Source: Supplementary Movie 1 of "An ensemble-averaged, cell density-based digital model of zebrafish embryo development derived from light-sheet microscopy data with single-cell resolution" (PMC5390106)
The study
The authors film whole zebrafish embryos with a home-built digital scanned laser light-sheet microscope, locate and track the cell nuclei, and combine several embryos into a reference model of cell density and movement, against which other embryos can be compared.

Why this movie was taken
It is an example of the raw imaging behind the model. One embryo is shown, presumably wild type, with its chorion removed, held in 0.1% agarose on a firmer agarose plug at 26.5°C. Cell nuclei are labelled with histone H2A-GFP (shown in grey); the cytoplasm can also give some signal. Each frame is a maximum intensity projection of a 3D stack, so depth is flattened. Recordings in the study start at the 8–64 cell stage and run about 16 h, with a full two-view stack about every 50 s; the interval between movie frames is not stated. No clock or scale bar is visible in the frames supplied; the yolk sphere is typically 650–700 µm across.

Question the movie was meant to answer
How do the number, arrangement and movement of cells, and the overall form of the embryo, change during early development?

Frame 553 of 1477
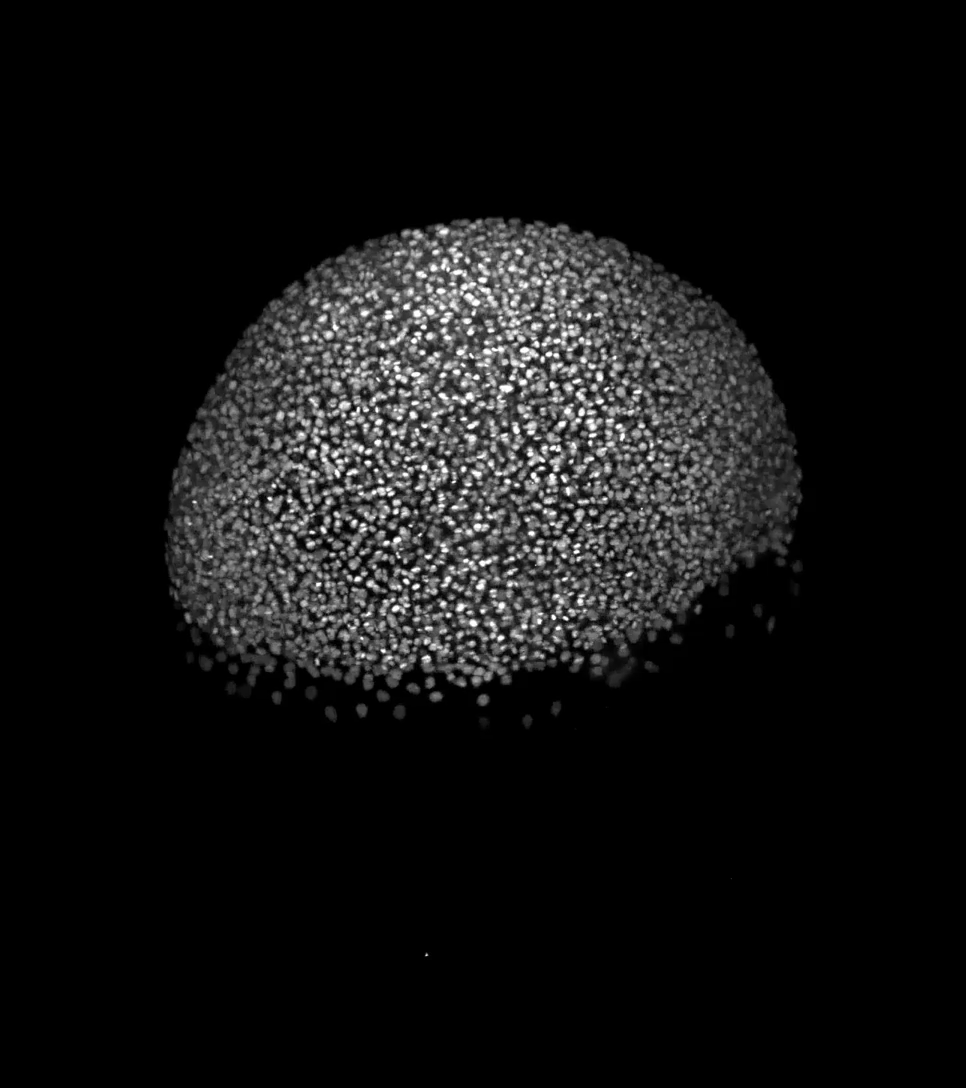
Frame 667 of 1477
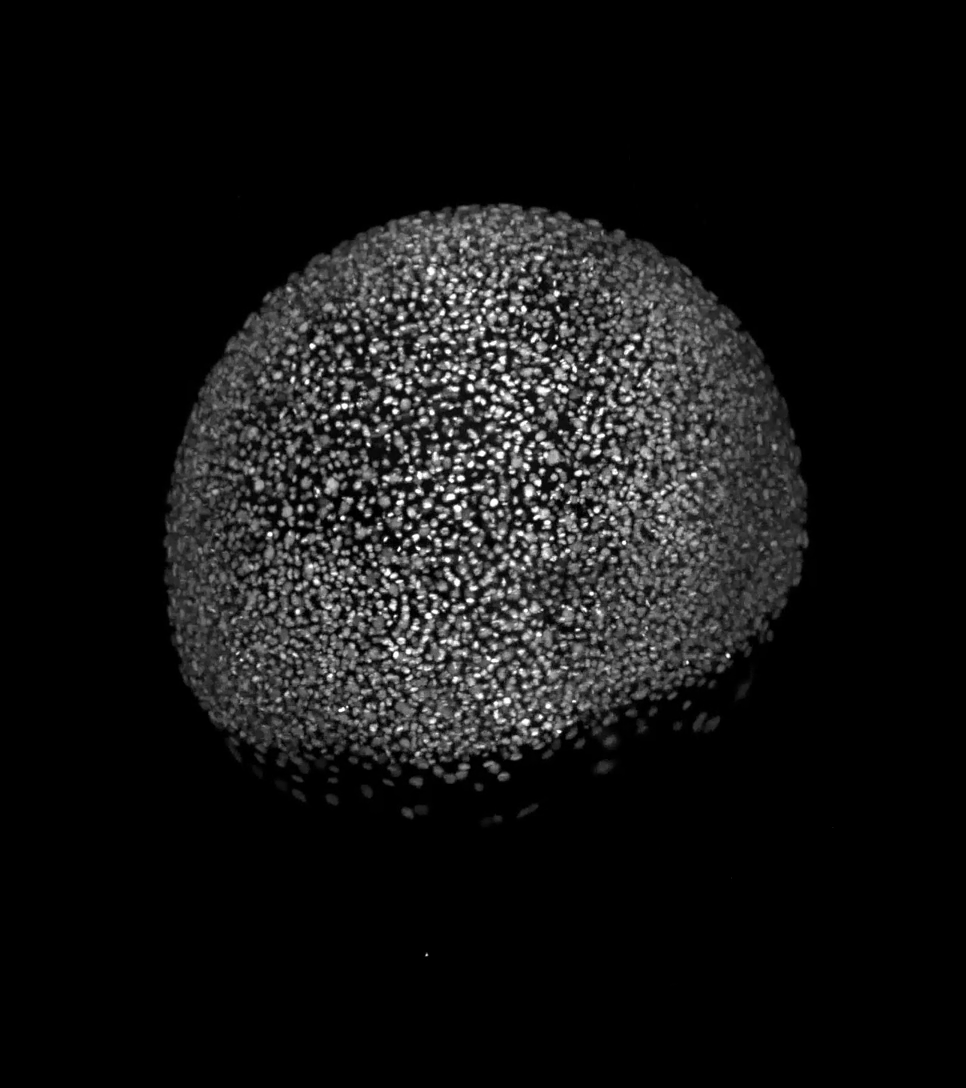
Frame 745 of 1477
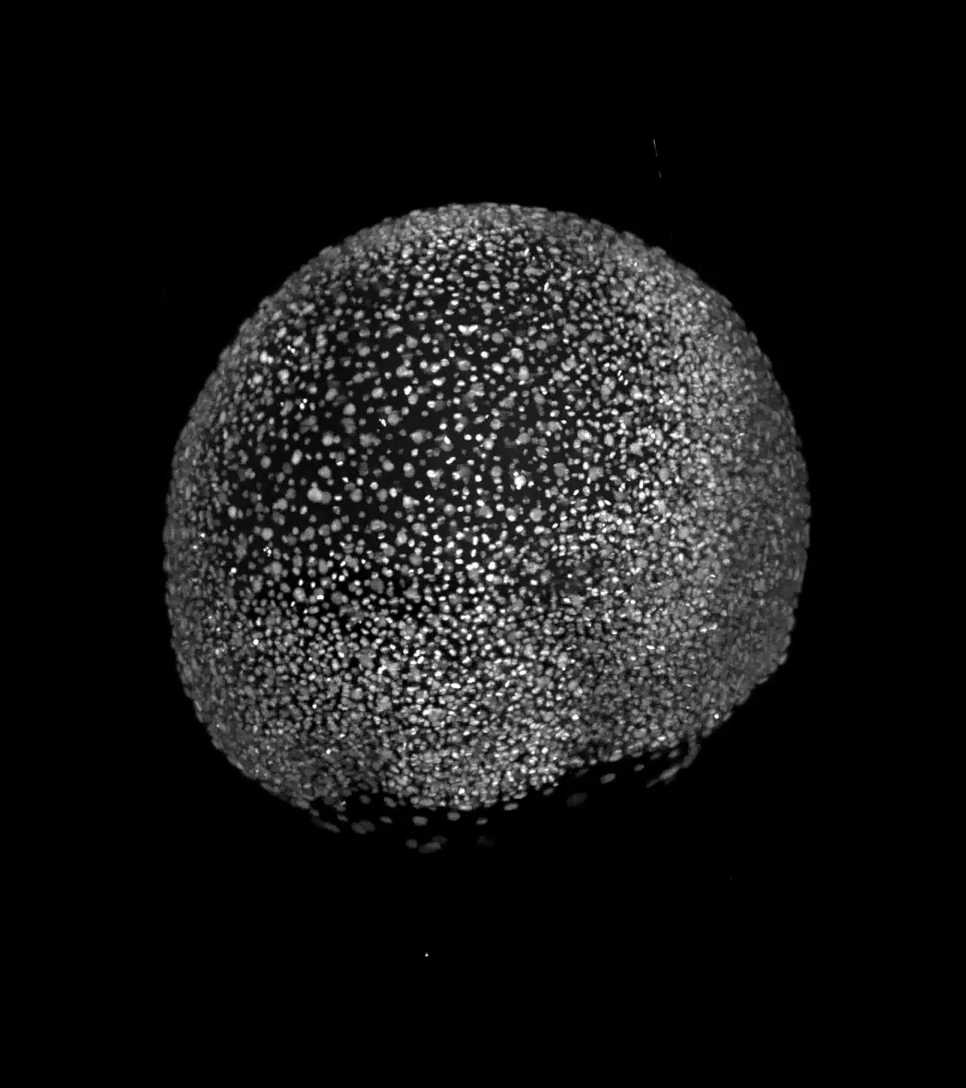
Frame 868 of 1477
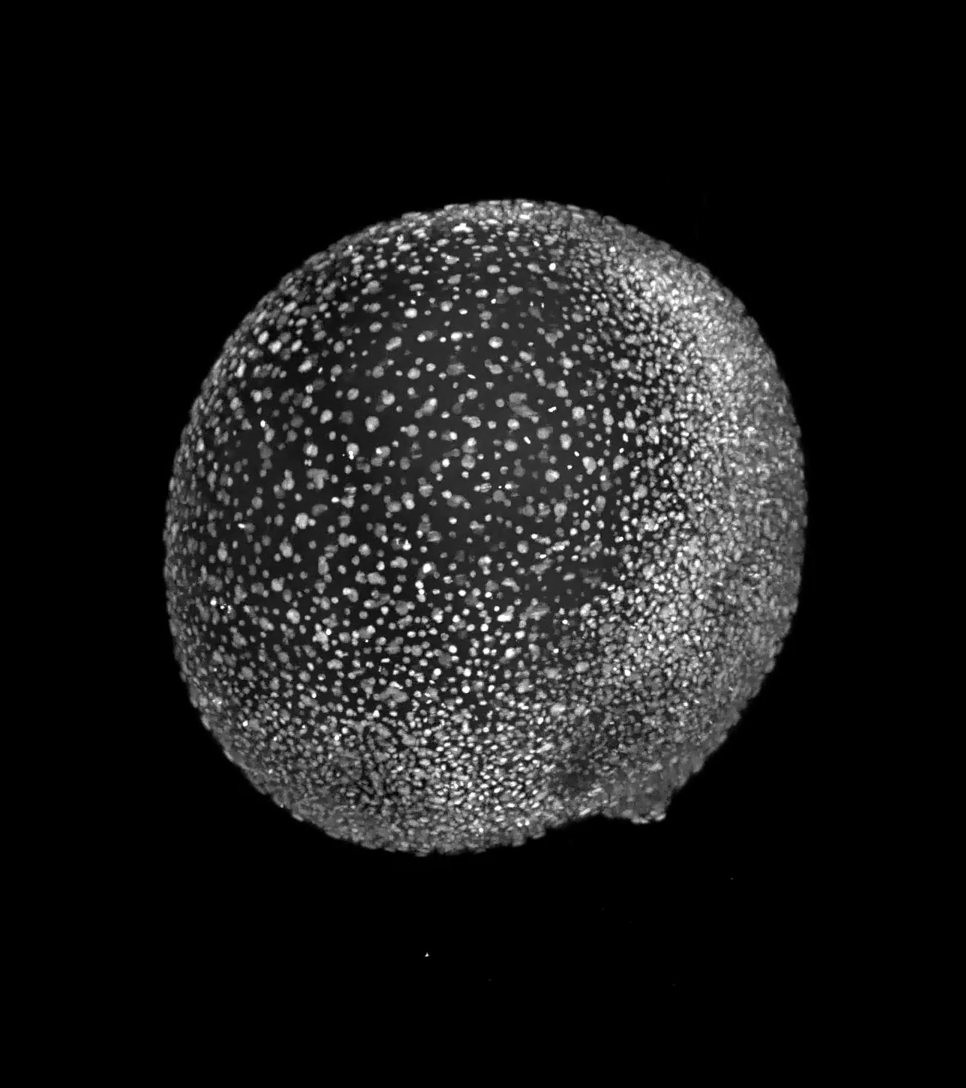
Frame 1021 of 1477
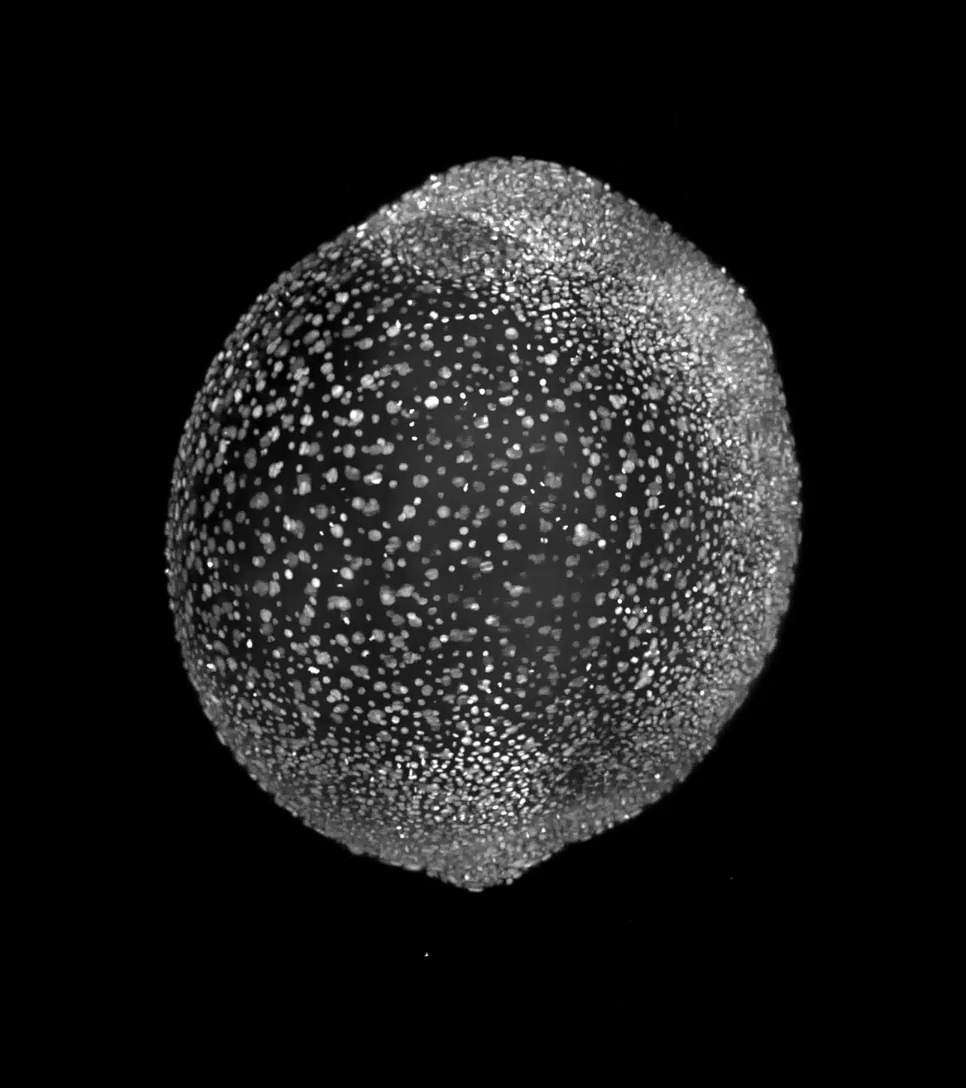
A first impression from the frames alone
A discontinuity stays at one longitude: first a margin kink, then a density edge, then a cell-poor patch. Seen: around frames 549-553 the fast and slow parts of the margin meet at a kink. By frames 717-760 a fairly straight animal-vegetal edge in brightness and density meets the margin at nearly the same longitude. Dark, cell-poor patches lie along it at frames 802-886, and one persists beside the tail bump until about frame 1055. The notes treat the slanted margin and the diverging cell streams separately. Inference: one tissue boundary may underlie all of these, perhaps where dorsally converging cells part from cells heading for the ventral or tail side, so that the sheet thins. The light-sheet streaks in early frames run across the embryo, so an ordinary illumination shadow fits poorly, but a seam from fusing the two views could mimic the edge. I cannot show that the kink and the later patches involve the same cells.

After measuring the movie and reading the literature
A stationary image defect mimics a tissue boundary
Two dark patches and part of a vertical edge in this zebrafish embryo movie stay at one place in the picture while cells move through and temporarily fade, so they are probably a stationary optical defect and not a boundary carried by the tissue.

What could not be tested comes first. There is one embryo, one view and no second movie. The unfused views are unavailable, and the embryo's outline stays put as steadily as the feature. So I can show that the feature does not travel with the cells, but not whether it belongs to the microscope, the mounting or the yolk beneath.

The first reader saw a margin kink, a straight edge and cell-poor patches at one longitude of a gastrulating embryo, and proposed one tissue boundary. The dark features exist. The upper patch keeps its place, within about 20 pixels, in 11 of 11 windows from frame 565 to beyond 1165, and the lower patch in 6 of 6 windows from frame 865. Meanwhile the cells stream vegetally and dorsally. A marker carried by the tracked cells from the upper patch would have moved 158 pixels by frame 742 and 248 by frame 1000.

The same nuclei fade on entering and recover on leaving. At the upper patch 16 of 18 entering tracks dimmed, to about half, and 16 of 22 leaving tracks brightened; none of 150 random sites matched either change. At the lower patch 5 of 6 dimmed but only 4 of 6 recovered, so that case is weaker. Only two tracks crossed the upper patch completely and none the lower. A brightness step for moving nuclei also lies around x 530-570 below the equator, but similar falls occur near the limb and the sign reverses above the equator, so the edge is less secure.

The kink does not share the longitude for long: it is near x 530-575 at frames 532-613 and near 470-515 otherwise. Tilted mounting and agarose friction, described in the supplement, would explain a slanted margin. Flow at the lower edge and patch converges instead of spreading; the upper patch expands, as does neighbouring tissue on one side.

A stationary optical defect is the best explanation, about 75% for the patches. Its cause is inferred. Yolk glow is undimmed in the upper patch, which argues against a plain shadow and favours local blur, in keeping with the smeared nuclei seen there. A yolk-anchored irregularity remains at about 15%. A fusion seam fits poorly, because those artefacts are reported in middle planes.

The source figures and supplements show smooth density and flow, with no such patch or edge. Shadow artefacts in light sheets are well known, and dorsal convergence is ordinary. Nothing biological is left as new; counts near x 570 in this movie may be too low.

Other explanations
(a) Yolk- or egg-surface-anchored irregularity past which cells slide, about 15%. For: the outline is as steady as the patch; the patch deepens; yolk glow is normal in the upper patch. Against: nuclei dim and then recover, so it too would have to act by bending light or by moving cells in depth.
(b) Tissue boundary with diverging cells and thinning (first reader), about 5%. Against: the feature does not move with cells; flow at the lower edge and lower patch converges (-0.22 +/- 0.03 and -0.10 +/- 0.03 per 100 frames). For: the upper patch lies in expanding tissue (+0.22 to +0.37), but so does x 480 at the same height (+0.24), while x 640 converges slightly (-0.07), so there is a broad real gradient there. Layer thickness could not be measured from a projection.
(c) Seam from fusing two opposite views, under 5%. The views are 180 degrees apart and the paper puts fusion artefacts at middle planes, which should project near the limb (inference).
(d) Noise or drift: excluded for the patches by the controls and their fixed place.
(e) The kink alone: tilted mounting and friction on stiff agarose, described in the supplement, fits the slanted margin; not tested here.

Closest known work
PMC6168557 (opened at passages): absorbing material gives shadow artefacts on both illumination and detection paths in light-sheet microscopy, and added views or two-sided light do not remove all of them. Same general class; differs because attenuation there is measured, whereas here the object is unknown and the upper patch keeps its yolk glow, so blur fits better.
PMC8481280 (opened at passages): zebrafish strain maps from 8 hpf show dorsal compaction and ventral expansion. This matches the ordinary background flow; no stationary gap is described in the passages read.
PMC6376877, PMC6158350 (abstracts only): stripe artefacts from light-sheet obstruction.
PMC5390106 (source, opened). What is left as new: nothing biological; only the warning that nuclei near x 570 in this movie are under-detected.

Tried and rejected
Density, amplitude and background maps showed broad gradients but could not separate dimness from absence. Whole-face map correlations between windows mix in slow tissue change, so they were not used. A first crossing test had too few complete crossings (1, 0 and 0 for upper early, upper late and lower) and gave only 1.06 (n=2) on leaving the lower patch; it was replaced by the entry/exit test with controls. Yolk-glow profile: no step at x 570; patch-level yolk glow did not support simple shading of the upper patch. Lower tracked density inside patches (0.52-0.75) is not evidence of fewer cells, since faded nuclei are missed. Frames 181-505 show no clear patch, when the cell sheet barely reached that place. Faint streaks near x 555-580 in frames 1-43 shift and vanish; no conclusion drawn.

